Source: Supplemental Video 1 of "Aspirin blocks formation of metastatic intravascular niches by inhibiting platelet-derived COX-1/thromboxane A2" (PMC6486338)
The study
The authors use mouse models and cell assays to test how aspirin and selective inhibitors of the cyclooxygenases COX-1 and COX-2 act on blood-borne metastasis, and which cells and products are involved.

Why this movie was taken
It is a live flow assay. B16F10 mouse melanoma cells (CMFDA, green) and platelets (PKH26, magenta) pass over a confluent monolayer of primary mouse lung microvascular endothelial cells (grey, transmitted light) in an Ibidi channel. Rows, top to bottom: vehicle, ASA (aspirin, both COX forms), SC-560 (COX-1 inhibitor), NS-398 (COX-2 inhibitor). Left column: transmitted light plus fluorescence; right: fluorescence only. Flow is 0.05 dyn/cm2 for 10 min, then 1 dyn/cm2 for 2 min to challenge attachment; acquisition was 12 frames per minute. The printed clock reads 00:00 in the first frame and 01:30 in the last, probably min:s; it may restart when flow changes. Scale bar length is not stated.

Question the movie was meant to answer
Do the drugs affect tumor cell attachment to the endothelial layer and platelet association with tumor cells, at low and higher shear?

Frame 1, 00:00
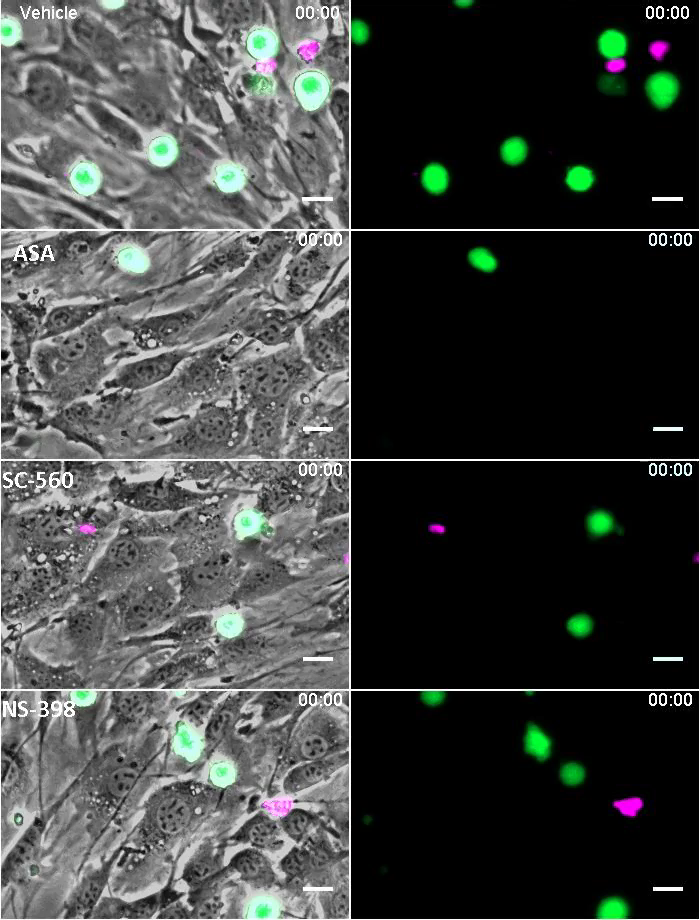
A lung microvessel wall is modelled here: endothelial cells form a spread, largely continuous sheet, while melanoma cells and platelets pass over it in flow. A tumor cell stays only if its adhesive bonds with the endothelium outlast the drag. From other work, platelets can help by linking to tumor cells, for instance through fibrinogen between platelet and tumor integrins (PMC3296185). Platelet COX-1 feeds synthesis of thromboxane A2, which recruits more platelets. Endothelium makes prostacyclin, which restrains platelets; in mouse arteries most of it comes from COX-1, while endothelial COX-2 also protects against thrombosis (PMC6791564). COX-1 inhibition can therefore remove a push and a brake together, and comparing aspirin with the selective inhibitors asks which enzyme supports attachment on balance.

Tumor cells already sit on the monolayer at clock zero, so this is probably not the first contact between cells and endothelium; whether they are firmly held needs later frames. Most are round, as expected of cells that have not spread. The vehicle field holds about seven, with one platelet cluster against a tumor cell and another nearby. The aspirin field has one tumor cell and no evident platelets; SC-560 has two, with small platelet clusters apart from them. NS-398 looks closer to vehicle, with several tumor cells and a large platelet clump, probably an aggregate, lying on endothelium rather than on a tumor cell. These are single small fields, so the differences are only suggestive.

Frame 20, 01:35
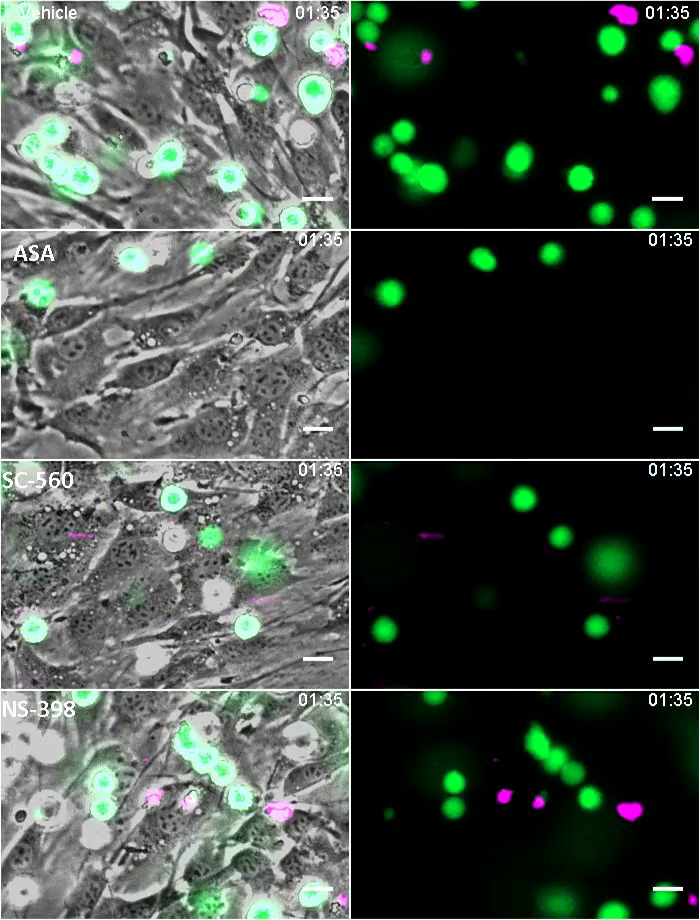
Tumor cells are being delivered to the endothelium in growing numbers, but only some form bonds that hold. In vehicle, six original cells stay in place, three newcomers caught by about 00:30 remain beside one of them, and another arrests by 00:45 against the platelet clump at the downstream side and is still there at 01:35. In NS-398, new arrivals collect against held tumor cells, forming a short chain by 01:20. Resident cells probably slow and trap followers, by direct contact or disturbed flow, and an anchored clump may do the same. Aspirin keeps its one resident; few other cells cross its field, and the two new at 01:35 are untested. SC-560 loses one original cell by 00:10, while the other creeps downstream, mostly in the first five seconds, suggesting bonds that break and reform; two later arrivals stay for at least 15 seconds.

Vehicle and NS-398 retain platelet clumps, including a large one that lodges on a vehicle tumor cell by 00:40 and two small NS-398 clumps held from 01:20, whereas platelets only pass through or touch briefly under aspirin and SC-560. This fits a COX-1 contribution, but vehicle's first tumor-associated clump had slid off by 00:20, and much tumor cell capture occurs without visible platelets. My clock-zero counts included transient cells, so they overstated firm attachment.

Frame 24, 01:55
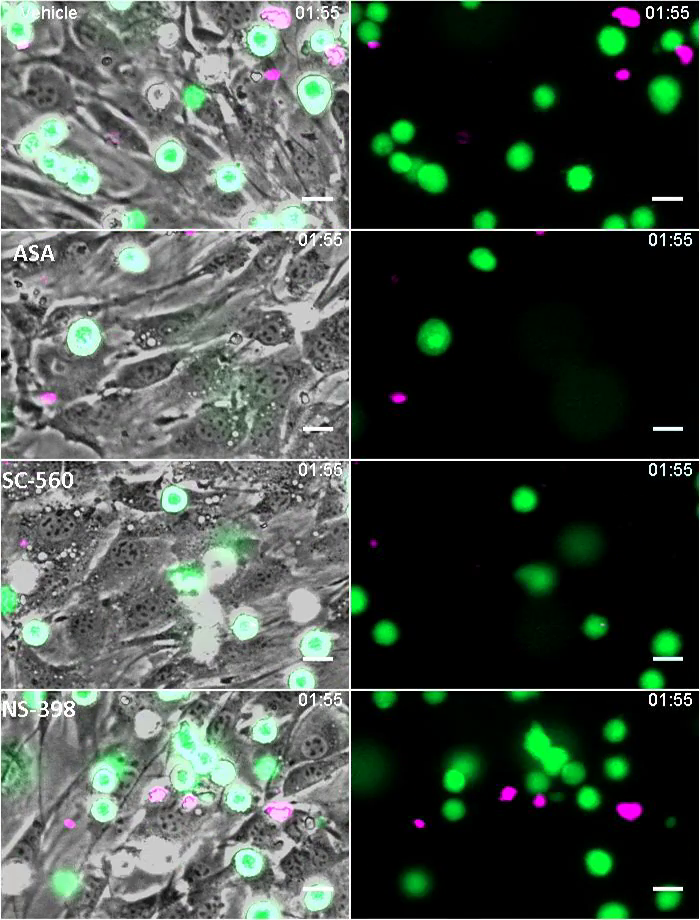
Adhesion now separates cells that are bound from cells that are only passing, since the established tumor cells in every condition hold their places for these 20 seconds. In vehicle the cluster and its single neighbours stay put. In NS-398 the chain stays, another cell sits against it at 01:55, and a separate cell has kept its place since 01:50. Under aspirin, both untested cells leave within five seconds, so only the resident is bound; the large cell now downstream of the inlet side is again unproven. SC-560 keeps three cells throughout, so COX-1 inhibition does not abolish attachment here, and my earlier picture of weak bonds was too strong.

Platelet clumps stay anchored in vehicle, where both large ones abut tumor cells, and in NS-398, where they lie mainly on endothelium. Another vehicle platelet moves steadily downstream, probably rolling or drifting near the wall. Aspirin and SC-560 show only isolated platelets or streaks, though background glare hid brief contacts in some conditions. No mass detachment suggests a shear challenge.

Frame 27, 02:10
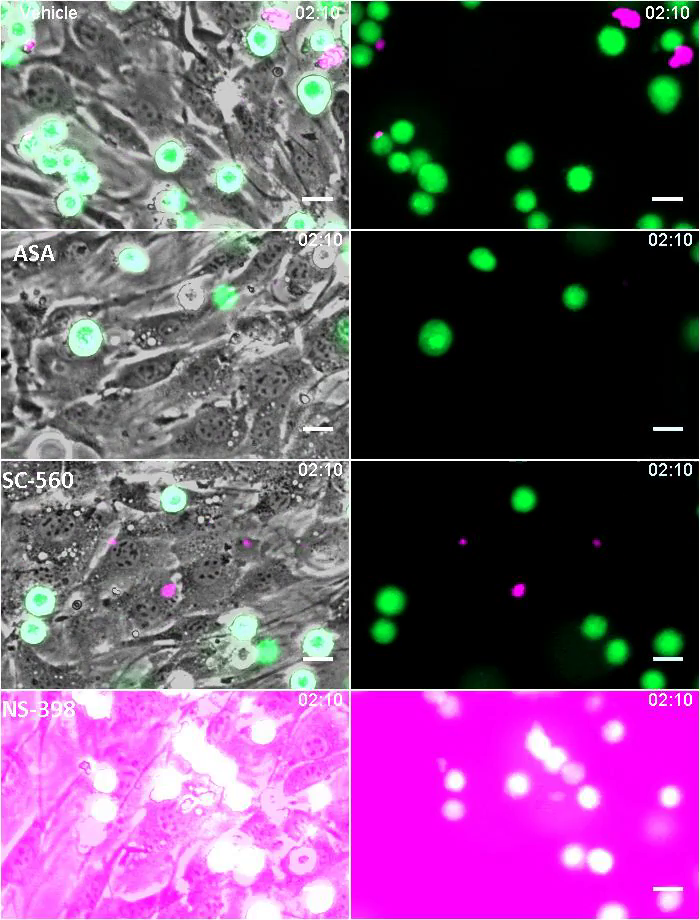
Tumor cell capture is continuing, mostly beside cells already bound, while most unsupported arrivals move on. In vehicle, a cell joins the lower edge of the cluster by 02:05 and stays at 02:10. SC-560 gains a similar pair: a cell reaches a bound neighbour by 02:00 and holds for ten seconds, so this trapping survives COX-1 inhibition. Under aspirin the large cell has now held since 01:55, making two bound cells, but another only touches the original resident before leaving its side.

NS-398 gives the clearest tumor cell–platelet encounter here: a tumor cell stops against an anchored platelet clump at 02:05 and remains at 02:10, although glare then hides the platelets. The clump may be acting as an adhesive bridge, but chance or slowed local flow could also hold it. The cell that touched the chain at 01:55 left by 02:00, so contact alone is insufficient. Vehicle's drifting platelet probably joined a clump. One SC-560 platelet lingers, slightly displaced, on endothelium.

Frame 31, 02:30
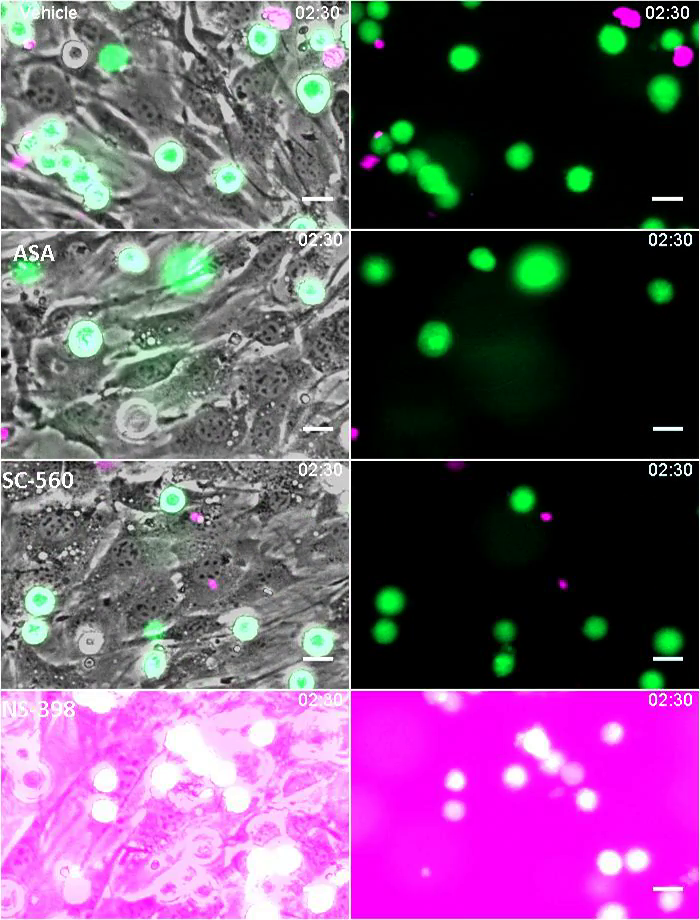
Tumor cells are still being sorted into bound and passing ones, and where a cell stops does not by itself decide its fate. In NS-398, the tumor cell that stopped against an anchored platelet clump keeps its place, with the clump overlapping its edge from 02:15 to 02:25, after which glare hides the platelets but not the cell. The bridge I suggested therefore remains possible. Another tumor cell only touches the separate large clump at 02:15 and is gone by 02:20, so platelet contact is not enough. SC-560 shows the same split beside tumor cells: the pair formed by 02:00 persists, while a cell that touched another resident at 02:10 has left by 02:15. An irregular cell trailing small CMFDA-positive fragments, probably blebs or debris, has held there since 02:20, and a newcomer touches it at 02:30.

Aspirin gains a cell that has held since 02:15, slipping slightly downstream by 02:30. In vehicle, the cluster persists while its newest member shifts along its edge, as if bonds were breaking and reforming, and platelets appear beside it at 02:30.

Two SC-560 platelets advance steadily from 02:20 to 02:30, probably rolling or drifting near the wall, while the vehicle and NS-398 clumps stay fixed. This still fits COX-1-supported platelet anchoring, but single fields cannot prove it.

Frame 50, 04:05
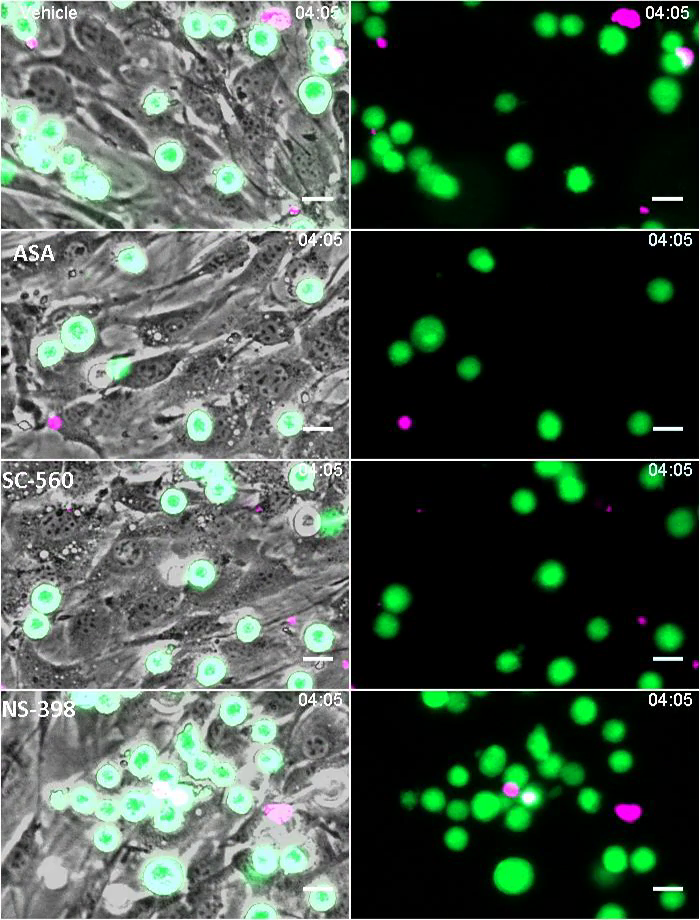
Tumor cells are now building up in all four conditions, but they gather around platelets mainly where COX-1 remains active. Under NS-398, captured cells surround the tumor cell that stopped against a platelet clump at 02:05, with a second clump beside it. The assembly fills in by 03:20, mostly on the upstream side, and another tumor cell overlaps the second clump from 03:55. In vehicle, a second tumor cell holds against the downstream clump from 02:35 through 04:05, next to the one there since 00:45. Platelet surfaces may add bonds or slow passing cells, but tumor cells also stick to one another, and cells touching NS-398's separate large clump at 02:55 and 03:35 soon left.

Aspirin now has about six bound cells, including one beside the large resident since 02:40. SC-560 gains a central cell that holds from 02:50 and another that slides past a bound cell before arresting by 03:40. My earlier contrast therefore applies better to platelet anchoring than to attachment itself: platelets cross both drug-treated fields, including a large SC-560 clump at 03:35, without staying, apart from a small signal at the inlet-side corner under SC-560 since 03:25. Some vehicle platelets pass through too.

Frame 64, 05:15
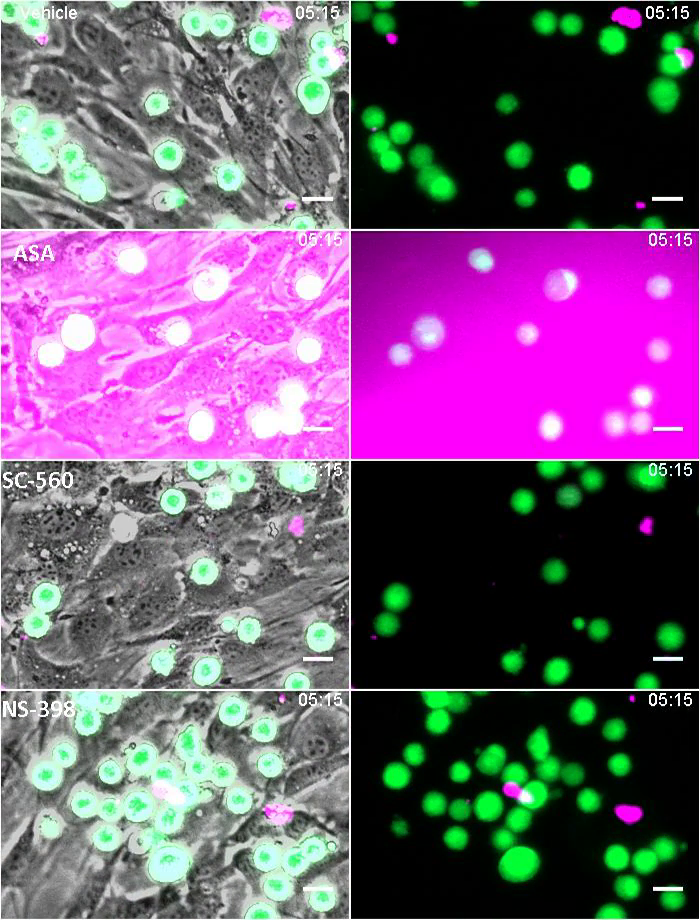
Tumor cell capture has nearly stalled in vehicle but continues under aspirin and NS-398, so anchored platelets alone do not set the pace of attachment. Vehicle keeps its bound tumor cells and platelet clumps, including the clump against tumor cells; one newcomer creeps past both upstream clusters from 05:00 to 05:15 without stopping. Aspirin gains two cells that have held since 04:15, one of them paired with a resident, another since about 04:35, and one that settles above that pair by 05:10. A larger cell slips downstream after 04:50 and is arrested by 05:05, probably as bonds slow and then stop it. These cells bind without visible platelets, presumably through direct contact with endothelium.

NS-398 tumor cells still collect, now also around the downstream pair by 05:05, well away from the central clumps, which favors tumor cell–cell trapping as one route. Under SC-560, two large platelet clumps cross one after the other, the first from 04:50 to 05:00 and the second from 05:00 to 05:15, each moving roughly two to four tumor cell diameters every five seconds, so aggregates exist there without anchoring. Under aspirin, a platelet that reaches a tumor cell at 04:15 is only passing and is gone by 04:30; glare hides platelets at 05:15.

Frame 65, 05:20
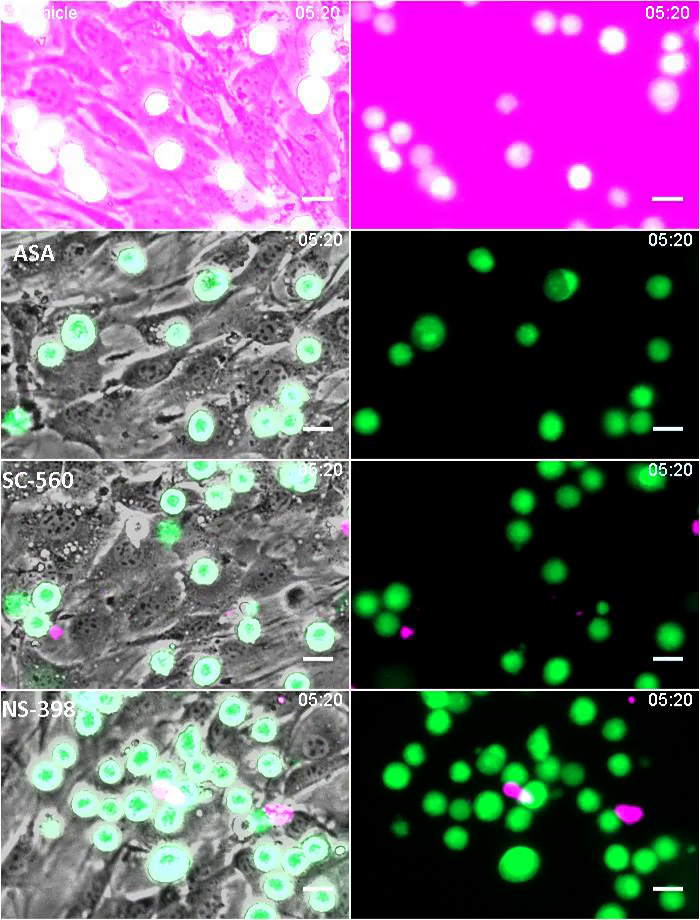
The bound tumor cells in all four conditions hold their places, while new arrivals are still sliding over the endothelium without firm bonds. Vehicle's untested 05:15 newcomer has left its spot and may be the cell now farther downstream. Aspirin has a cell entering at the inlet side, SC-560 has one beside its upstream pair and another below a bound cell, and NS-398 has one beside the large anchored platelet clump. In several of these, fluorescence and transmitted light do not overlap, probably because the cell moved between exposures, so contact is not yet capture.

Aspirin's glare has cleared to show no visible platelets, while all its established cells remain, including the larger one arrested by 05:05. That supports platelet-independent attachment. The SC-560 aggregate has probably moved on to the downstream edge, and a smaller clump is now near the upstream tumor cell pair. NS-398's clumps stay anchored; vehicle's are hidden by glare.

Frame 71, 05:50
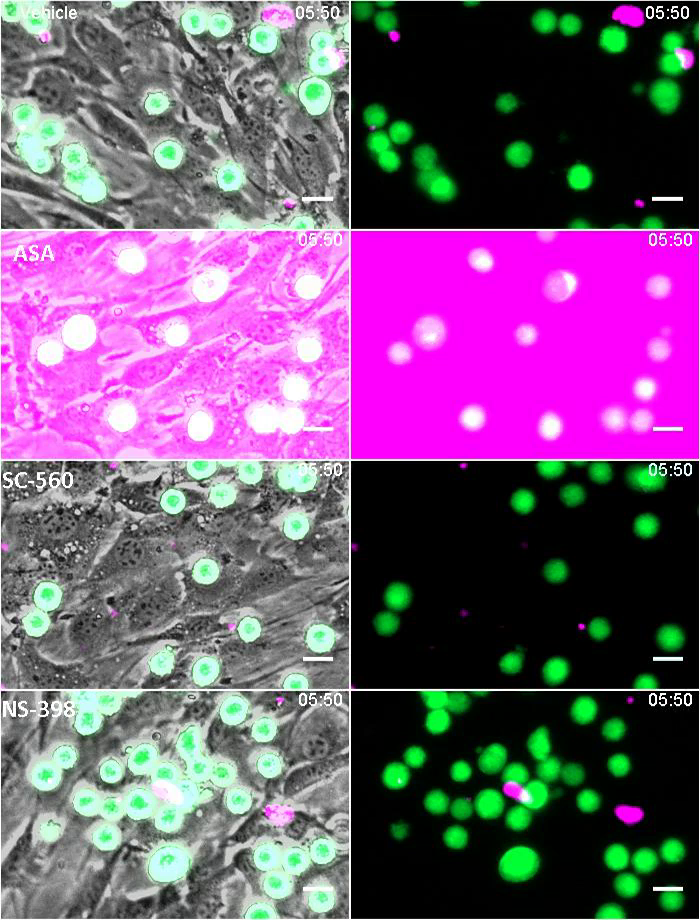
Firm adhesion remains selective: most tumor cells passing over the endothelium leave even after touching a bound neighbour. Under aspirin, the inlet-side cell is arrested by 05:25 and still holds at 05:50. Another cell advances past several bound cells, meeting them in turn from 05:30 to 05:45, then is gone. Vehicle likewise loses a cell that pauses against a bound one at 05:30, and NS-398's newcomer leaves its large platelet clump by 05:25. SC-560 captures one cell by 05:45, still sliding five seconds earlier, with no visible neighbour or platelet, so my tumor–tumor trapping idea is at best a partial explanation.

Platelet anchoring still separates the conditions. Vehicle and NS-398 clumps stay put, including a small vehicle clump on endothelium and a faint platelet signal in its upstream cluster. Two SC-560 clumps travel through and leave; a small one beside a tumor cell at 05:50 is untested. Aspirin does receive platelets: one clump slows past the newly arrested cell until 05:45, perhaps through transient bonds, before glare hides its fate.

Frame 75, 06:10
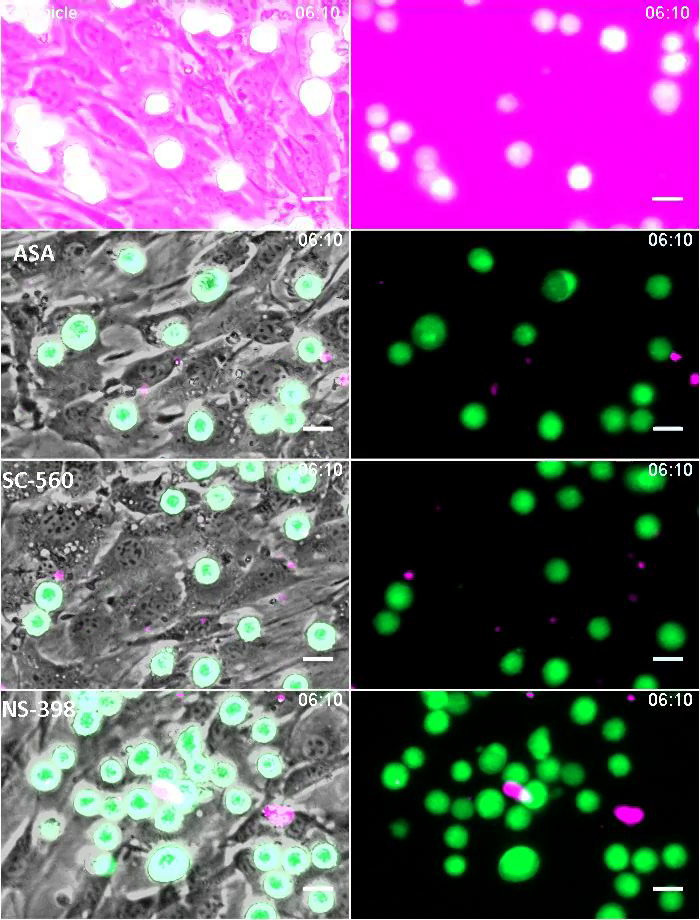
Tumor cell attachment is close to steady over these 20 seconds, while platelets remain mobile on the drug-treated side of the COX-1 comparison. Bound tumor cells hold in all four conditions, but passing ones leave SC-560 and NS-398 within five seconds. NS-398's latest arrival enters by 06:05 and reaches a bound cell at 06:10, still sliding between exposures, so its capture is unproven.

Vehicle clumps stay anchored through 06:05, before glare hides them, and NS-398's persist through 06:10. Under aspirin, two clumps advance between 05:55 and 06:00. One skirts a bound tumor cell to its downstream side, and a clump of the same size lies there again at 06:10, so it has probably been caught despite the glare between. A faint platelet signal keeps its place on endothelium from 05:55 to 06:10, so my statement that platelets do not stay under aspirin was too absolute. SC-560's untested tumor-associated platelet is gone by 05:55, while another clump creeps from the inlet side toward the upstream tumor cell pair, probably through short-lived bonds near the wall.

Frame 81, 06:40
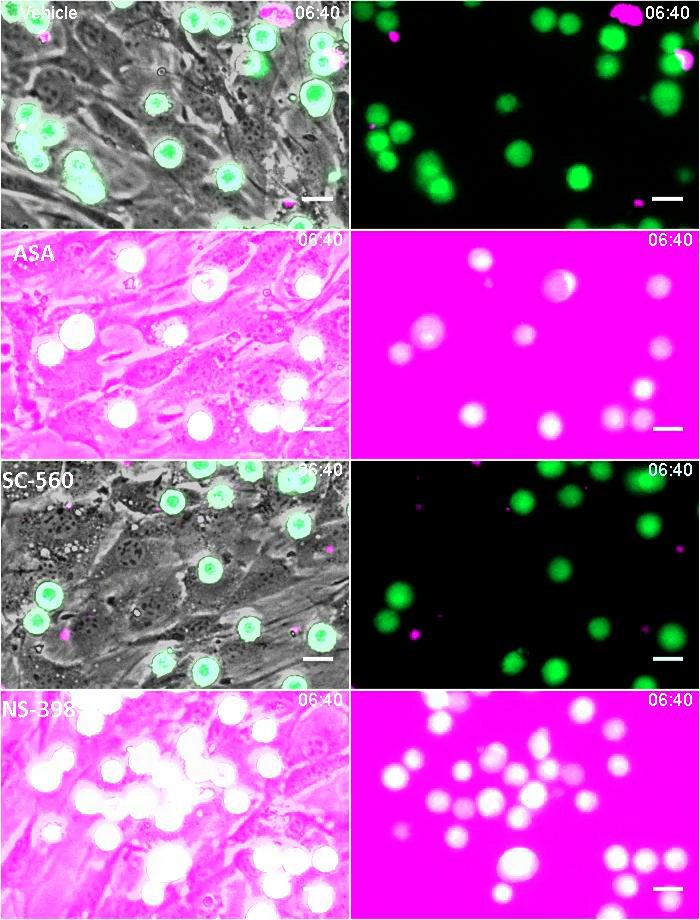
Platelets are now anchoring against a tumor cell even with COX-1 blocked by aspirin. The clump beside the downstream bound cell holds its place from 06:10 through 06:35, before glare hides it, and the faint platelet signal on endothelium also persists. My contrast of anchored versus non-anchored platelets is therefore better stated as a difference in size and frequency, since another aspirin clump speeds past and leaves after 06:25. Probably residual adhesion, independent of thromboxane, still works.

Vehicle shows more platelet anchorage: the large clump, the tumor-associated clump and smaller ones stay fixed whenever visible through 06:40. SC-560's creeping clump passes the upstream tumor cell pair and travels downstream through 06:30; another is near that pair at 06:40, untested.

Most passing tumor cells still fail to bind, including two in SC-560. NS-398's arrival slides from its first neighbour to a large bound cell and holds there by 06:20. Vehicle's newcomer is still moving at 06:40. Bound cells otherwise remain throughout.

